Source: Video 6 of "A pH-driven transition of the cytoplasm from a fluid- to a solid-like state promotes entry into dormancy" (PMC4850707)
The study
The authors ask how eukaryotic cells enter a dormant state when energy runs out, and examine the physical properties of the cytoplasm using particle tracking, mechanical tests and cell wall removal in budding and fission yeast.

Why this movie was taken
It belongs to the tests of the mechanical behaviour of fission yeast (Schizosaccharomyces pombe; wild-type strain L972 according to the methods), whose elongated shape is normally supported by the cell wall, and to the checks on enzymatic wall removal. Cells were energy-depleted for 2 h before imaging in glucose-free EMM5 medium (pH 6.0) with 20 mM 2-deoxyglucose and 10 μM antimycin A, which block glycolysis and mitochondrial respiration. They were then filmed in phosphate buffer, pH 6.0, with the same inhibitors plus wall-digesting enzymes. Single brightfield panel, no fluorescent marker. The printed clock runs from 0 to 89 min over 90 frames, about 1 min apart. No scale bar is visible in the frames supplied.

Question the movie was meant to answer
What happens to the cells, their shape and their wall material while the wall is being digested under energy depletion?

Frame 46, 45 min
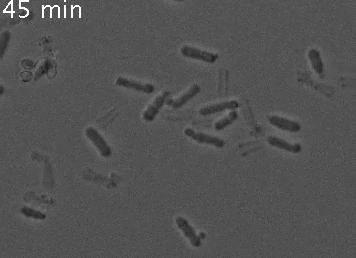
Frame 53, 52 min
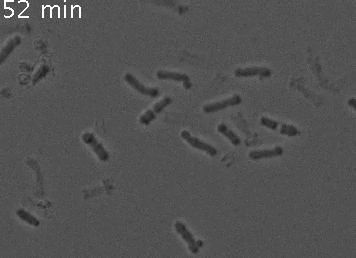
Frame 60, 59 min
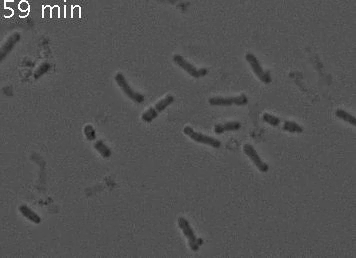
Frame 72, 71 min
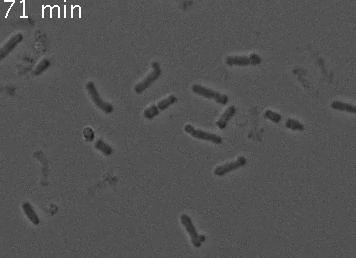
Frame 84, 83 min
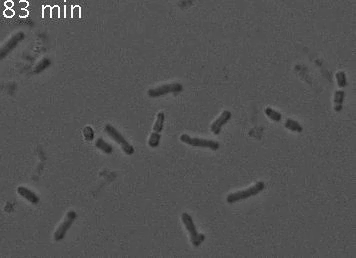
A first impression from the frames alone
Split rods open to a near-fixed gap and stay collinear, as if joined by an invisible spacer. Seen: in the right-hand pair the gap opens within a few minutes, widens slightly until about frame 62, then keeps roughly the same centre-to-centre spacing to frame 90, including while the pair turns at frames 77-79. The central-left pair also turns as a unit at frames 80-84. The end-to-end span of the right-hand pair becomes clearly longer than the parent rod, and the added length is mostly the gap. Established: free micrometre-scale bodies would diffuse apart and lose alignment within minutes, as the unattached cells here do. Inference: a clear structure, such as a septum remnant, wall cuff or membrane tether, links the pieces and sets the spacing. The pieces may have been pushed outward from a central wall sleeve, a different geometry from the one-ended escape of the other cells. This goes beyond a choice between 'septum' and 'breakage'.

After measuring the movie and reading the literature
Some yeast halves stay linked after wall loss
When the wall of starved fission yeast is digested, four two-piece rods are seen in one movie; two of the four clearly move while their halves keep a nearly constant distance, as if physically linked, but one of those two bends freely like a hinge, and what links them is not seen.

Fission yeast starved of energy keep their rod shape when the wall is digested, and many slip whole out of the old wall. The first reader noticed rods that part into two pieces and proposed an invisible spacer that holds them straight at a fixed distance. I found four such pairs in the movie. The decisive test, a stain for wall, septum or membrane in the gap, cannot be run here, and no clear repeat was found in two other movies viewed as stills.

Opening from a single rod is seen in three of four pairs. The right-hand rod narrows at its left tip, notches at mid-length and shows a clear gap at frame 50. The gap grows from 3.5 to about 7 px and stops; the ends are then 41-42 px apart, against 31 px for the parent. Spacing varies by only 0.33 px afterwards, but this pair barely moves once stage drift is removed, and the dish is coated to hold cells. The left pair is equally static, its spacing falls and one half rounds up. It tests nothing.

Two of four pairs are informative because they move. The central pair turns from about 30° to 79° at 18.0 ± 0.5 px, with a neighbouring rod in contact. The late pair travels 60 px in ten frames at 21.6 ± 0.6 px, with a slight upward creep. Mobile single rods step about 6 px per frame; the only measurable pair of separate neighbours fluctuated by 3.9 px. A physical link in these two pairs is the best inference. The late pair was already split when it entered, so two sister cells stuck end to end remain possible there.

Collinearity does not hold generally. The late pair's halves swing from -42° to +36° relative to each other, so its link acts as a hinge, not a stiff spacer.

The nature of the link is untested. A septum or wall remnant is likeliest, since three splits are near-medial and facing ends are rather square in two. Against it, no septum was visible beforehand, parents were not long, and the left split is uneven. Averages hint at a neck in the central pair and side rails in the right pair, but blur and halo could produce both.

The paper describes only rods leaving sheaths, and its stills of this movie end at 41 min, before the splits. The nearest paper opened, PMC6857596, reports solid cylinders leaving wall shells. What is left as new is modest: linked halves in two of four pairs.

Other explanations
1. Side-wall sleeve without septum (about 15%): for, weak rails in R, emptied sheaths elsewhere; against, N bends through about 80°, so not an intact stiff tube.
2. Breakage or pinching of an unseptated solid body with a membrane or cytoplasm tether (about 12%): for, possible neck in C, parents not long, no septum seen, uneven split of L; against, near-medial splits and rather flat facing ends in R and N.
3. Halves separately stuck to concanavalin-A-coated glass, no link: sufficient for L, possible for R, excluded for N (60 px travel), unlikely for C (turns about 45-50° at constant spacing, though with a neighbour in contact). About 6% as the general account.
4. Stage movement or chance co-drift: rejected for N and C by drift correction and changing axis; the chance rate rests on only 1 reference pair.
5. Sister cells already separated and sticking end to end: rejected for R, C, L (one rod before), not excluded for N, whose splitting was not seen. About 7%.

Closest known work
Nearest paper opened: PMC6857596 (relevant passages). Same: starved fission yeast with solid cytoplasm slip out of wall shells as solid cylinders and keep shape for days. Left as new: two halves of one rod keeping a nearly constant distance while moving, 2 of 4 pairs here; no such pairs in the passages read; its movies were not viewed.
PMC4850707 (source, opened): same movie, whole-rod exit from the sheath; linked halves not mentioned.
PMC5863765 (opened): rounded spheroplasts for ring assembly; no linked halves in the passages read.
PMC3892166 (abstract only): wall-defective fission yeast divide by extrusion; living growing mutants, different mechanism.
PMC4489101, PMC5127554, PMC5993333 (openings only): septum made of linear beta-glucan; background. No test of its resistance to this enzyme mix was found.
PMC3240611 (abstract only): round spheroplasts, the cited method.

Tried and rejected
Went against the reading: N is not collinear and its spacing creeps up from 19.8 to 22.0 px; C's spacing shrinks slightly after the split; L's spacing falls and the half rounds up; R and L nearly anchored, so their constancy is weak; parents not long; no septum before the split; gap centre of R brighter than background; split of L uneven; no repeat in 2 movies.
Inconclusive: averaged gap images and halo model.
Failed runs: automatic tracks of N and C lost frames, N redone with seeds; a check ended in an error and is not used.

